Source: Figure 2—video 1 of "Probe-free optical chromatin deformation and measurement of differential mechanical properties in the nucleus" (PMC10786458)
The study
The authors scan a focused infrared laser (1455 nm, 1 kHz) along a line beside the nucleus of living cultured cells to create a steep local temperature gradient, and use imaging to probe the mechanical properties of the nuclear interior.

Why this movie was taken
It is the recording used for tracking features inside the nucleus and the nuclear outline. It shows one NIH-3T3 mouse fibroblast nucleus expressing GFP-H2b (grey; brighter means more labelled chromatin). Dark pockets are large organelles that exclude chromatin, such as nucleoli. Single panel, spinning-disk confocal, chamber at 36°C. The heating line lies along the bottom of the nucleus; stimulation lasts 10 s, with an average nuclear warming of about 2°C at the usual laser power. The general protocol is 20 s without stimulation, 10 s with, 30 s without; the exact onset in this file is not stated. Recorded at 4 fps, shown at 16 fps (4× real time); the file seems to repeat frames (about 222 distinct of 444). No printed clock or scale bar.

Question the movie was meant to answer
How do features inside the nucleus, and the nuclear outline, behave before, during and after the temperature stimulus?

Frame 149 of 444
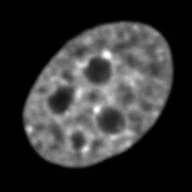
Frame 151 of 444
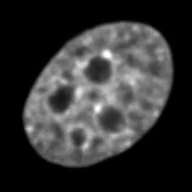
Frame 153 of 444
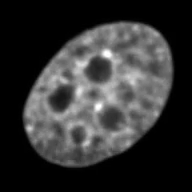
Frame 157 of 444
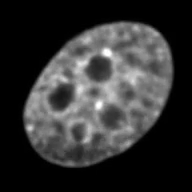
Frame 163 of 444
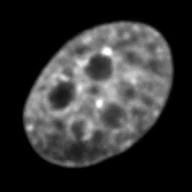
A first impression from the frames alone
A chromocentre lengthens along the gradient inside a region compressed along that direction, and stays elongated. Seen: the chromocentre beside the nearer large nucleolus is nearly round at baseline, becomes a longer, brighter oval along the push during frames 163-228, and still looks like a tilted oval at 341-443. The farthest nucleolus's chromocentre instead broadens across the push during heating, then rounds up again. Displacement falls with distance from the heat, so both regions should on average be shortened along the gradient. Flattening of the far one fits this; lengthening of the near one does not. Inference: the near chromocentre may be pulled against its nucleolar anchor, squeezed from the side, or pushed harder because it is denser. Its lasting shape suggests plastic deformation, a slower internal relaxation, or reorientation in depth. This contrasts with the rapid recovery of the small nucleolus's chromocentre.

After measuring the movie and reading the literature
Chromatin spot beside nucleolus lengthens, partly recovers
When one side of a cell nucleus was briefly warmed, one dense DNA spot beside a nucleolus became about a fifth longer, while other spots in the same nucleus lengthened, shortened or stayed the same, and its apparent lasting stretch is no larger than the shape drift seen without heating.

Two parts of the claim fail. The spot was not nearly round beforehand (aspect 1.37), and lasting elongation is not shown. What stands is a lengthening during heating, in one spot of nine tracked.

A heat gradient below this fibroblast nucleus pushes chromatin upward for ten seconds. Beside a large nucleolus, a bright chromocentre's long axis grows 22%, from 8.45 to 10.35 px, with its short axis unchanged; aspect reaches 1.69, about five baseline standard deviations. Gaussian fits and a fixed threshold agree. It lengthens along a tilt it already had.

It is the only one of nine bodies whose aspect rises by 0.3. The others are mixed: vertical extent grows in four of nine including this one, barely changes in four, and clearly shrinks in one. The far spot mainly broadens. In a second heated nucleus, one of ten does the same without an evident merger, 1.34 to 1.69, and returns to 1.37; two further rises look like mergers. No unheated body of eleven reaches 0.3, but one rises 0.20. Two of nineteen against none of eleven cannot separate heating from chance across spots; the timing at laser onset carries the case here.

Afterward, 45-67% of the change is lost. Late aspects of 1.48 and 1.53 sit on the pre-heat trend (1.50, 1.55), although the long axis slightly exceeds its own trend. Three of eleven unheated bodies drift further.

Is the neighbourhood compressed? On a wide ring, yes (0.91 vertically). Close by, the answers conflict: a narrow ring and flow give stretch (1.20; 1.22-1.31), while the half-ring away from the nucleolus gives compression (0.88), and the narrow ring stretches along another axis. Chromatin to the left moves 14.5 px, the nucleolus roughly 7-9. I infer strain at this boundary, at about 45%; the mechanism is untested. The long axis is 70-75 degrees from the line to the nucleolus, against a radial pull. A depth change, about 30%, cannot be tested in one plane with saturated pixels.

The source paper is the only paper I opened. Its Figure 2 shows this nucleus but tracks dark voids; Figures 4 and 5 already report patchy strain, extended dense chromatin and nucleolar binding. Its large cluster keeps its shape. New is only this spot's shape course. Figure 1, two figure supplements, the author-response image and the reporting form stayed unopened because calls ran out.

Verdict: a real transient deformation in one spot, no demonstrated plasticity, of modest interest.

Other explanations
1. Out-of-plane tilt or a neighbouring lobe entering focus, about 30%. For: single plane; area rises about 20% with the minor axis unchanged; the nucleolus loses contrast; late signal rises. Against: signal flat during heating (5763 to 5730), though 3-5 pixels are saturated.

2. Radial pull by a nucleolar anchor, about 8%. Against: the baseline spot-to-nucleolus line is near 140 degrees, about 70-75 degrees from the long axis. Drawing along the rim belongs to the favoured explanation.

3. Denser body pushed harder, about 7%. Against: other dense bodies in the same nucleus do not respond alike.

4. Threshold, background or saturation artefact, or spontaneous change, about 10%. Against: three measures agree and onset follows the laser. For: an unheated body changes by +0.20 over the same window.

5. Plasticity, as cause of the late shape only, about 10%. Against: late aspect is on the pre-heat trend, 3 of 11 unheated bodies drift more, and the matching spot in Fig 1-video 1 recovers. For: the late major axis slightly exceeds its trend.

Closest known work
Nearest, and the only paper opened: PMC10786458 (source). Same: same movie; patchy strain, extension of dense chromatin on average, binding of perinucleolar chromatin, largely reversible deformation. Left as new: the shape course of one small chromocentre, which changes by 22% where the paper's large inverted-nucleus cluster stays within about 1%.

Search openings only, not opened: PMC11988277 (chromocentre compaction and nuclear mechanics), PMC12359041 (peripheral heterochromatin tethering), PMC13144362 (Ki-67 anchoring chromatin at nucleoli). Six searches showed no title or opening describing a chromocentre lengthening beside a nucleolus under load; this is not proof of absence.

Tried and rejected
- Claim that most spots flatten: rejected on recount; only 1 of 9 clearly shortens vertically.
- Bodies (81,71) and (72,106) of Fig 1-video 1 lose aspect, but their long axes lie across the push and their heights rise (7.2 to 9.1) or stay (9.2), so they are not evidence of flattening.
- Far-spot Gaussian fit hit the zero-background bound; first affine script failed.
- Nucleolus segmentation merged at peak (area 332 to 474 px), so only its baseline vector is used.
- Nucleolus-side half-ring fit: implausible.
- Low-contrast survey tracks jump between features.
- Lasting plastic elongation: not established.

